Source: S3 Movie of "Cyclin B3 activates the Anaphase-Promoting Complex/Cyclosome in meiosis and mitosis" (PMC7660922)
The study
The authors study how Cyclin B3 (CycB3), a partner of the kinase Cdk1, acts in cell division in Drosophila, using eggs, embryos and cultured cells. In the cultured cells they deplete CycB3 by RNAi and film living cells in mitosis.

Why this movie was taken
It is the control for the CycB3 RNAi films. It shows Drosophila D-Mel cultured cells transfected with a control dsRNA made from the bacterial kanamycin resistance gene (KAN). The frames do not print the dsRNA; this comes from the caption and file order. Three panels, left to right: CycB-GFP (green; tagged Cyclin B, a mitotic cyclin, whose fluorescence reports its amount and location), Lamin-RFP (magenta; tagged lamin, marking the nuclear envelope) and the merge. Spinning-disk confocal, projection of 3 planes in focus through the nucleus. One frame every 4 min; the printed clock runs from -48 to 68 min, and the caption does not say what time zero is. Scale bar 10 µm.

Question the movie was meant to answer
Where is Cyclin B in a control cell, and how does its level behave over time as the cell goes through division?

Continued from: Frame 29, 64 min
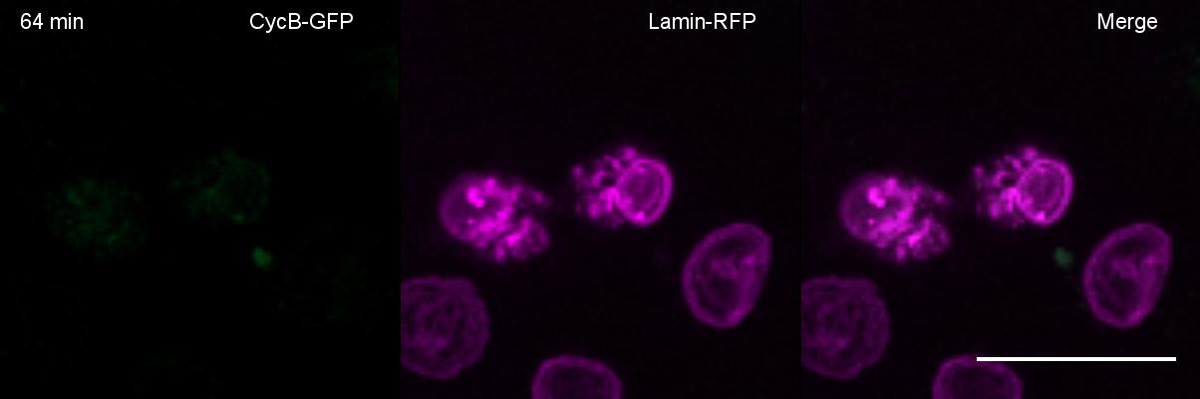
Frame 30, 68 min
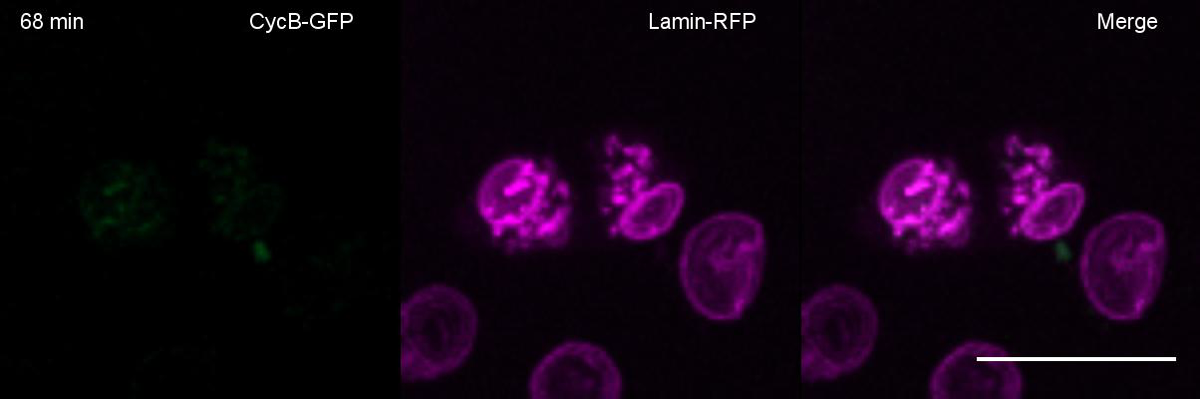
Both daughters end the film in early interphase with closed nuclei and no visible return of Cyclin B, about 48 min after the inferred anaphase onset. The lower daughter's lamin rim is a clear oval again, which supports rotation or focus, rather than breakdown, as the reason it looked unclear. A bright Lamin-RFP bar crosses this nucleus, either an envelope fold or a clump lying over it. The faint CycB-GFP signal has a streak at the same place, so much of the remaining signal is probably bleed-through and true Cyclin B may be even lower.

The upper daughter's nucleus now appears as a narrow ellipse that is no shorter than before, so it has probably turned or been squeezed rather than shrunk. Its cytoplasmic lamin clumps have strung out away from the nucleus, perhaps along membranes as the cell changes shape, and remain unabsorbed.

In this control cell, then, Cyclin B stays high until the metaphase exit, falls mainly through anaphase and cytokinesis, and stays low, as expected with APC/C active in G1.

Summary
Cyclin B-Cdk1 drives a cell into mitosis, and APC/C-driven Cyclin B destruction lets it leave. From -48 to -16 min the central cell concentrates Cyclin B in a closed, repeatedly deforming nucleus, from about 3 to almost 4 times the cytoplasmic level, with no change in the whole-cell signal. It rounds by -20 min, and bright Cyclin B foci, probably kinetochores, cluster within the nucleus from -12 min. Soluble lamin starts to rise by -4 min and the rim is in patches by 4 min, so clock zero probably marks envelope breakdown. Cyclin B spreads toward the cytoplasm while staying on central foci and probable spindle poles. Between 16 and 20 min the central foci almost vanish and the poles dim and move apart, which I infer is anaphase onset. The cell furrows at 24 min as cytoplasmic Cyclin B dims. Lamin rings appear at 28 to 32 min, when cytoplasmic Cyclin B is down to roughly 40%. Both daughters have closed nuclei by 40 to 44 min, and Cyclin B is near its floor by 44 to 48 min and stays there to 68 min, as expected in G1.

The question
The movie answers this clearly for one cell. Cyclin B is mostly nuclear before mitosis (-48 and -32 min), then forms foci within the lamin rim (-8 min). After lamina dispersal it is cytoplasmic and on central foci and probable poles (4 to 16 min). It shows no abrupt loss until the 16 to 20 min interval, when about a quarter of the signal goes, mostly from the spindle. The cytoplasmic pool then falls continuously from 20 min to about 44 min. Soluble lamin in the same cytoplasm stays level to 32 min and a neighbour stays bright, which argues against thinning and bleaching. Kinetochore location and anaphase timing are only partly answered, without chromosome or kinetochore markers. One control cell cannot show the normal range: the study's other control film, with lamin and histone reporters, takes about 50 min from zero to anaphase, against 16 to 20 min here. Nor can this film alone show the effect of CycB3.

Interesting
1. The spindle-associated Cyclin B disappears before the cytoplasmic pool clearly falls (16 to 24 min), and the poles outlast the centre, as reported for centrosomal Cyclin B in S2 cells (PMC6706241). The cytoplasm does not brighten meanwhile, so destruction at the spindle is more likely than release. The order is fairly sure, the cause less so. Faster imaging with a non-degradable CycB-GFP and a kinetochore marker would separate them.

2. Cyclin B is concentrated in the nucleus for at least 40 min before the lamina disperses, and slowly becomes more so. Nuclear entry may be insufficient to trigger breakdown, with Cdk1 perhaps still inhibited, or overexpression may force early entry. The timing is clear, but its meaning is uncertain. Endogenously tagged Cyclin B and a Cdk1 activity sensor could test this.

3. Lamin collects in cytoplasmic clumps after division and is not visibly absorbed by 68 min, although the upper nucleus enlarges modestly until about 52 min. The study's control with Lamin-GFP instead takes almost all its lamin into growing nuclei, leaving only a few small clumps, while its CycB3-depleted film with Lamin-RFP shows the same heavy clumping. The clumps therefore probably come from the Lamin-RFP reporter or its excess rather than from normal mitotic exit. Endogenously tagged lamin, with membrane and import markers followed for longer, would test this.

